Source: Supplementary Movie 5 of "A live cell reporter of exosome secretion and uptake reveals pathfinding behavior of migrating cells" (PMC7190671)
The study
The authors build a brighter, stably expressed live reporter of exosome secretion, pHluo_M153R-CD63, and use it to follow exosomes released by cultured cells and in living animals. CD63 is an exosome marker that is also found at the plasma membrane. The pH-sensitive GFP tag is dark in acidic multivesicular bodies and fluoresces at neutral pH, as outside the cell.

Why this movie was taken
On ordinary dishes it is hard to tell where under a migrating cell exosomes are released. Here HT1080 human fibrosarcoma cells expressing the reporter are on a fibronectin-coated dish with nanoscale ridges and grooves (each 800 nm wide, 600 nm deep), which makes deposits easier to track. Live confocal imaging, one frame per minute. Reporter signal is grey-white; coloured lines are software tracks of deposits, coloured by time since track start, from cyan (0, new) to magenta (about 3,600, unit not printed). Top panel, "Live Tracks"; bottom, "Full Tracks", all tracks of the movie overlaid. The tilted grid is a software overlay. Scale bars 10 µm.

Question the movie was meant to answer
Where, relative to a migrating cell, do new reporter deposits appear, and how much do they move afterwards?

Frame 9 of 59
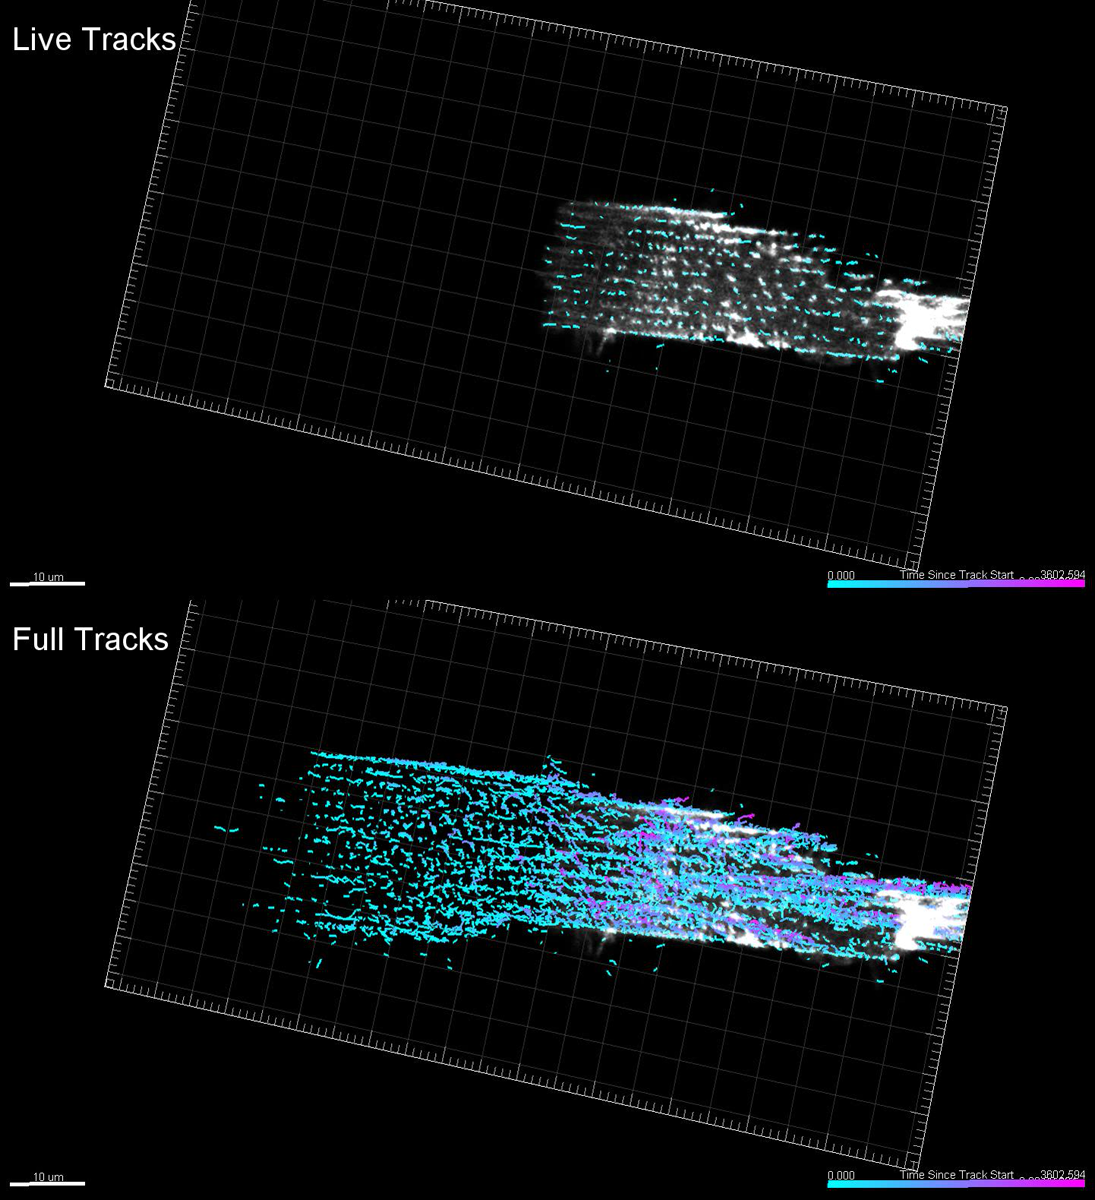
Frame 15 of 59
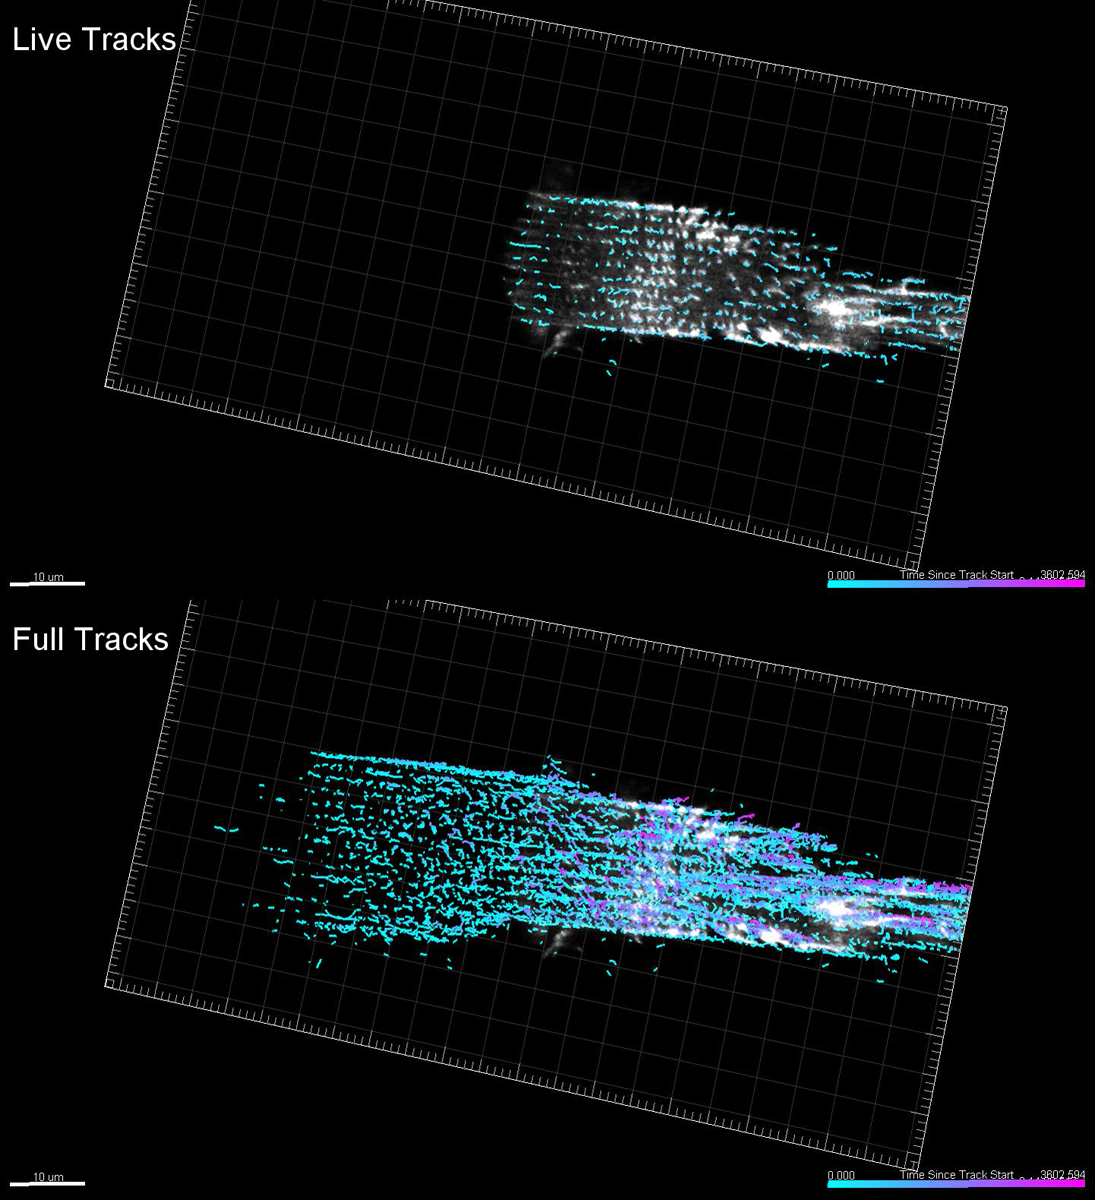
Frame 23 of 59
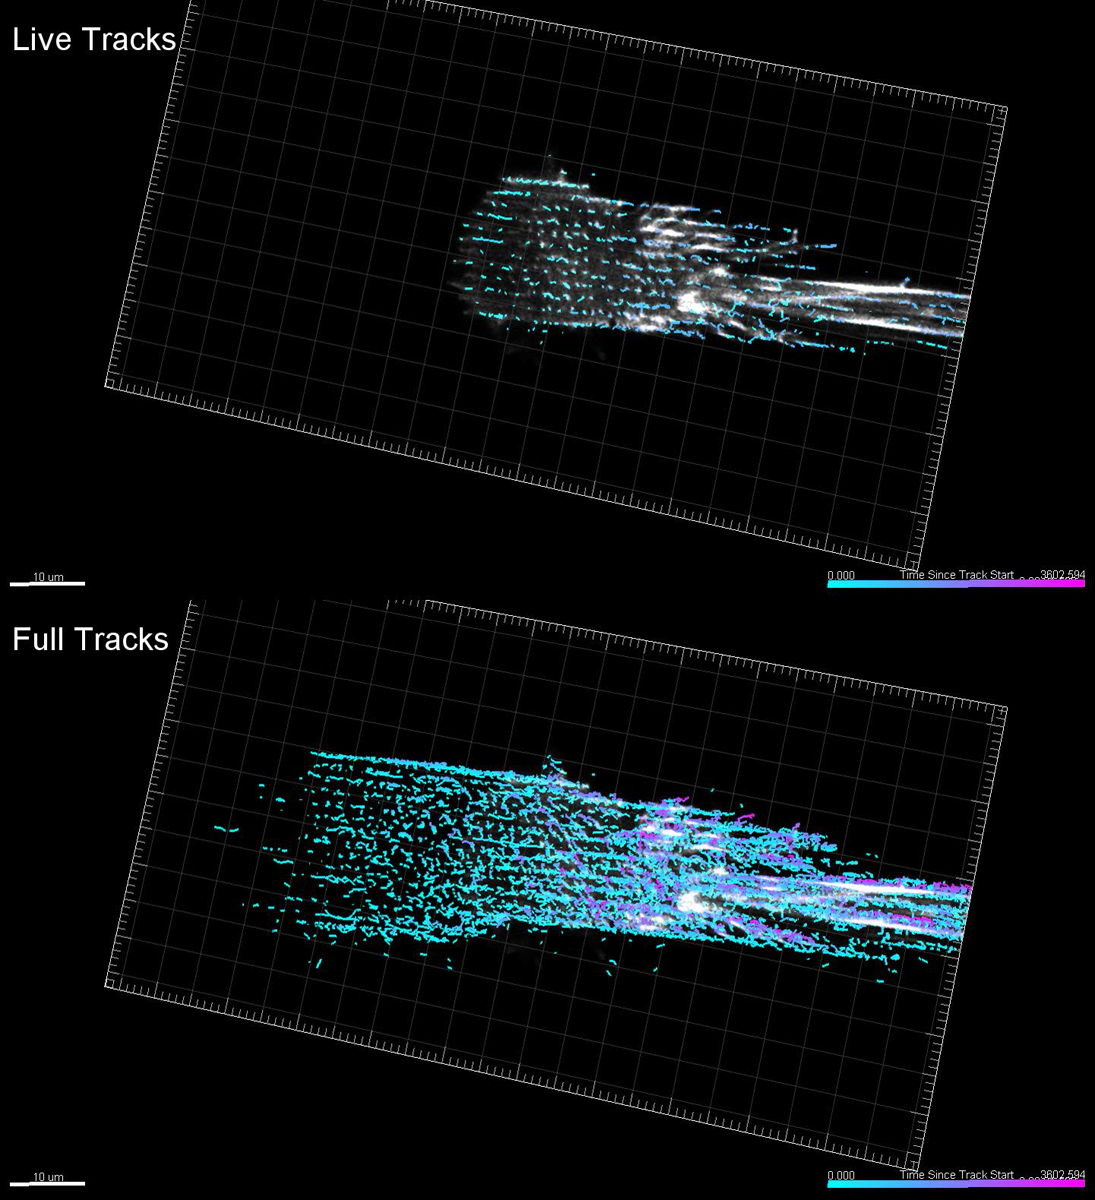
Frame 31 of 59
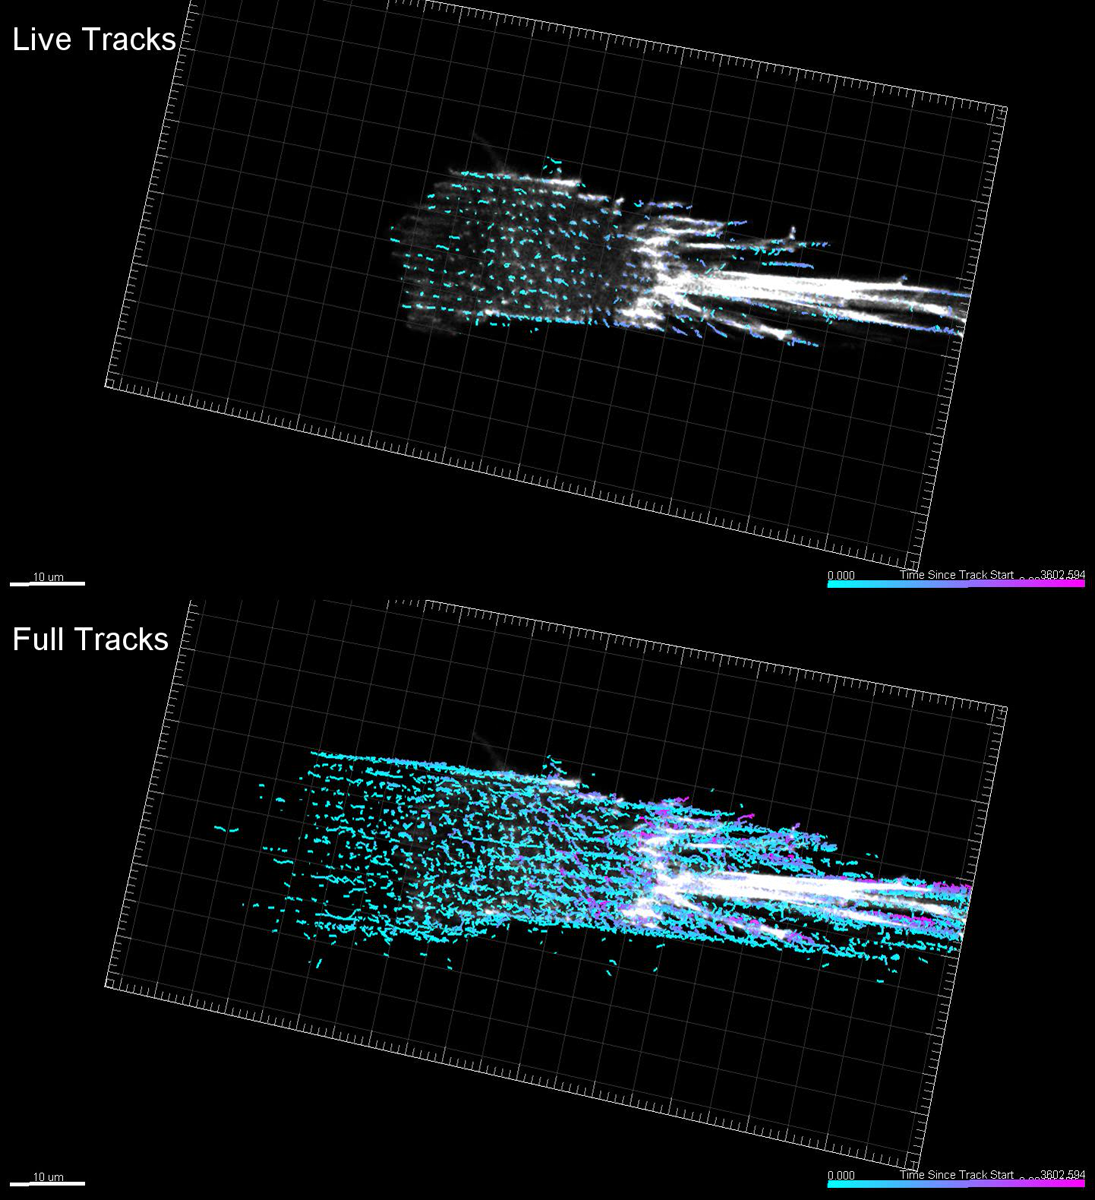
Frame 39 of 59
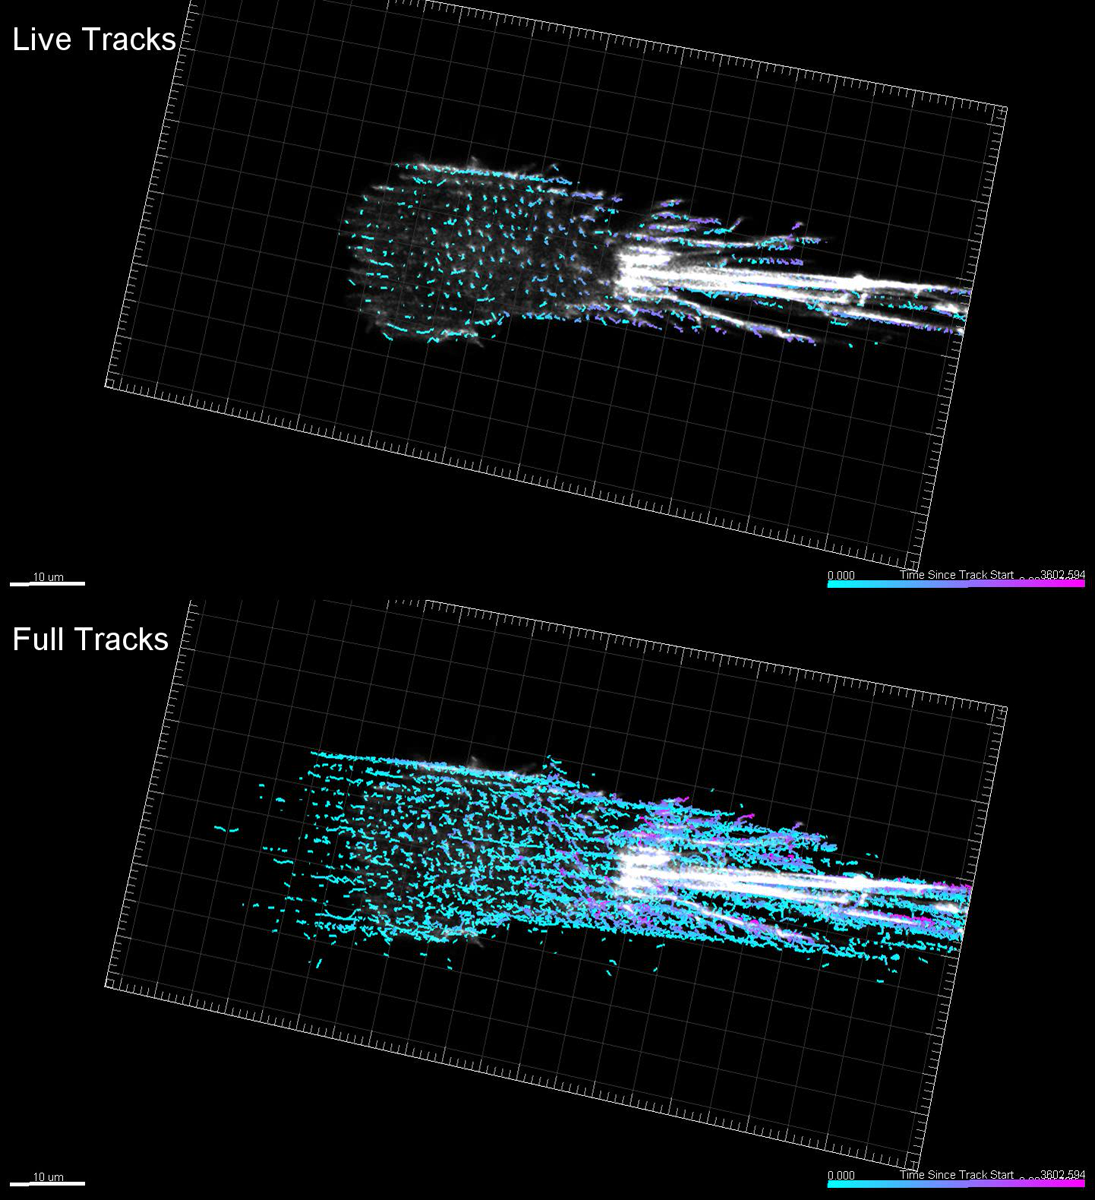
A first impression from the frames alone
The band that brightened early marks where the rear later stalls and builds its block. Seen: a transverse band of puncta brightens at about frames 10-17 and fades. About 15-25 min later the retreating rear slows and piles up its bright block at nearly the same substrate position, where many of the oldest tracks also lie. Inference: the cell may lay down a local adhesive or membrane-contact site that later holds its own rear, which would link deposition (or adhesion maturation) to rear detachment. Chance overlap in a single cell is possible.

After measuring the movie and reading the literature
Early bright band lies where rear later slows
In the one cell available, a strip of CD63 reporter that lit up at a fixed place under the cell lies within a few micrometres of where its bright tail root slowed 15-25 minutes later, but no test within this cell shows that the strip predicts or causes the slowing.

A crawling cell grips at the front and must let go at the back. The first reader suggested that a strip of CD63 puncta that brightened early later held the same cell's rear. This is one band and one slow-down in one cell, and the test that matters, many ridge cells with an adhesion marker, cannot be run on the published movies.

The strip is real. Signal at 84-94 µm rises from 53 to 87 between frames 5 and 13. Its front edge stays at 83.5-84.1 µm in frames 12-20 while the cell front draws away from 14.7 to 21.5 µm. Brightening is local and transient, so fixed shading or a gain change does not explain it.

The rear also slows there. With the front steady at 0.8-1.0 µm/min, the central block edge drops from 2.1 to 1.0 to 0.5 µm/min, reaching 95 µm at frame 20, 87 at frame 27 and 81 at frame 40. It creeps, does not stop, and dwells longest at the band's front edge and beyond, not at its brightest part. Clean slowing was measured in the centre rows only.

Is it the same material? In the upper third, yes for a while: the puncta pattern continues directly to frame 28 and stepwise to frame 36 beyond matched controls. In centre and lower rows it is lost by frame 20. So 'brightens and fades' is wrong for the upper rows, and there the later coincidence partly reflects persistence.

Prediction is not supported. Dwell does not follow earlier brightness (0.15, p=0.36), one map gives a negative relation (-0.47), and brighter band rows become dimmer block rows (-0.56). The agreement of band and block edges across ridges (r=0.74) falls to 0.43 (p=0.21) once cell slant is removed, and to 0.16 without two upper rows. An earlier bright zone at 95-103 µm was crossed at 2.5 µm/min, though it had dimmed by then. The oldest-track clue is slight. These tests are weak; they neither establish nor refute a link.

The source paper prints this cell and says front-laid deposits stay put, are reorganised at the rear and anchor retraction fibres. Its predecessor places CD63 at rear attachment sites, and stick-slip retraction is known. Only the band as a forecast of slowing would be new, and that remains untested. I favour ordinary rear retraction over a persisting patch (about 50%), then chance (38%), then a causal strip (12%). Adhesion, exosome identity and mechanism are all inferred.

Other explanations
1. Chance overlap in one cell (about 38%). For: one band and one slow-down; a 10 µm band in roughly 60 µm of rear travel makes overlap about 1 in 6 by length alone, more if the earlier 95-103 µm bright zone counts (inference). Band and block edges agree across ridges in raw form (r=0.74, 10 rows; 0.61, 19 overlapping rows) but this is mostly shared slant: tilt removed r=0.43 (p=0.21) and 0.21 (p=0.38); without the top two rows r=0.16 (p=0.70). Against: upper-row pattern continuity.
2. The band sets where the rear slows (about 12%). For: fixed edge, co-location, slowing from 95 µm, the band's rear side, with a steady front. Against: dwell does not follow earlier brightness (Spearman 0.15, circular-shift p=0.36; -0.47 with the frame 1-4 map; 0.10 with brightness just before arrival); brighter rows in the band are dimmer in the block (r=-0.56). The 95-103 µm zone had 70-86 at frames 1-8 and the central edge crossed it at about 2.5 µm/min (102.7 to 95.1 µm, frames 17-20). That counterexample is limited: the zone had dimmed to 52-60 by frames 15-17, and in centre rows it was 50-66 against the band's 89.
3. Focus or substrate effect (a route within rival 1, under 10%). For: unusually straight edge. Against: local and transient brightening. A transient change in ventral membrane height is not excluded.
4. What the puncta are: exosomes, membrane over ridges, curved or clathrin-linked adhesions; not separable with this reporter.

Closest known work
Nearest, opened: PMC7190671 (source): deposits made at the front later hold retraction fibres at the rear. What would be left as new is only a transverse band whose position forecasts a rear slow-down, and that is not shown here.
PMC4435734 (opened): same HT1080 system; reporter at rear attachment sites, trails adhesive, secretion precedes adhesion assembly; no rear-position forecast in the passages read.
PMC9755580 (opened): stick-slip rear retraction on adhesive stripes; no CD63 or earlier band.
PMC5674152 (opened): integrin puncta specify and anchor migrasome sites on retraction fibres, not under the cell body.
PMC10920918 (opened): stable alphaVbeta5 scaffolds interconvert between adhesion types; retraction fibres carry this integrin; no rear-slowing test in the passages read.
PMC10567576, PMC10225744 (abstracts only): curved and reticular adhesions, alternatives for the puncta.

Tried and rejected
Static shading or gain step as cause of the band (rejected). Zone carried at constant lag behind the front (rejected). Whole-band pattern at one fixed alignment, frames 10-17 vs 28-40: r=-0.07, no match. First punctum test gave controls fewer shifts than the data; redone fairly: upper rows survive, centre and lower do not. Positive control: adjacent frames 0.85-0.90. Row-edge correlation as evidence for a link: dropped after tilt removal. Lit-fraction and low-percentile rear trackers jump because fibres stay lit, so their speeds are not used. A weak second band at 75-78 µm (49 vs 26 at 70-74, frame 18) is no brighter than 79-82 µm (48); a jumpy tracker passes it in frames 48-50 with positions 75.1, 75.3, 71.2, too noisy to show or exclude a second stall.

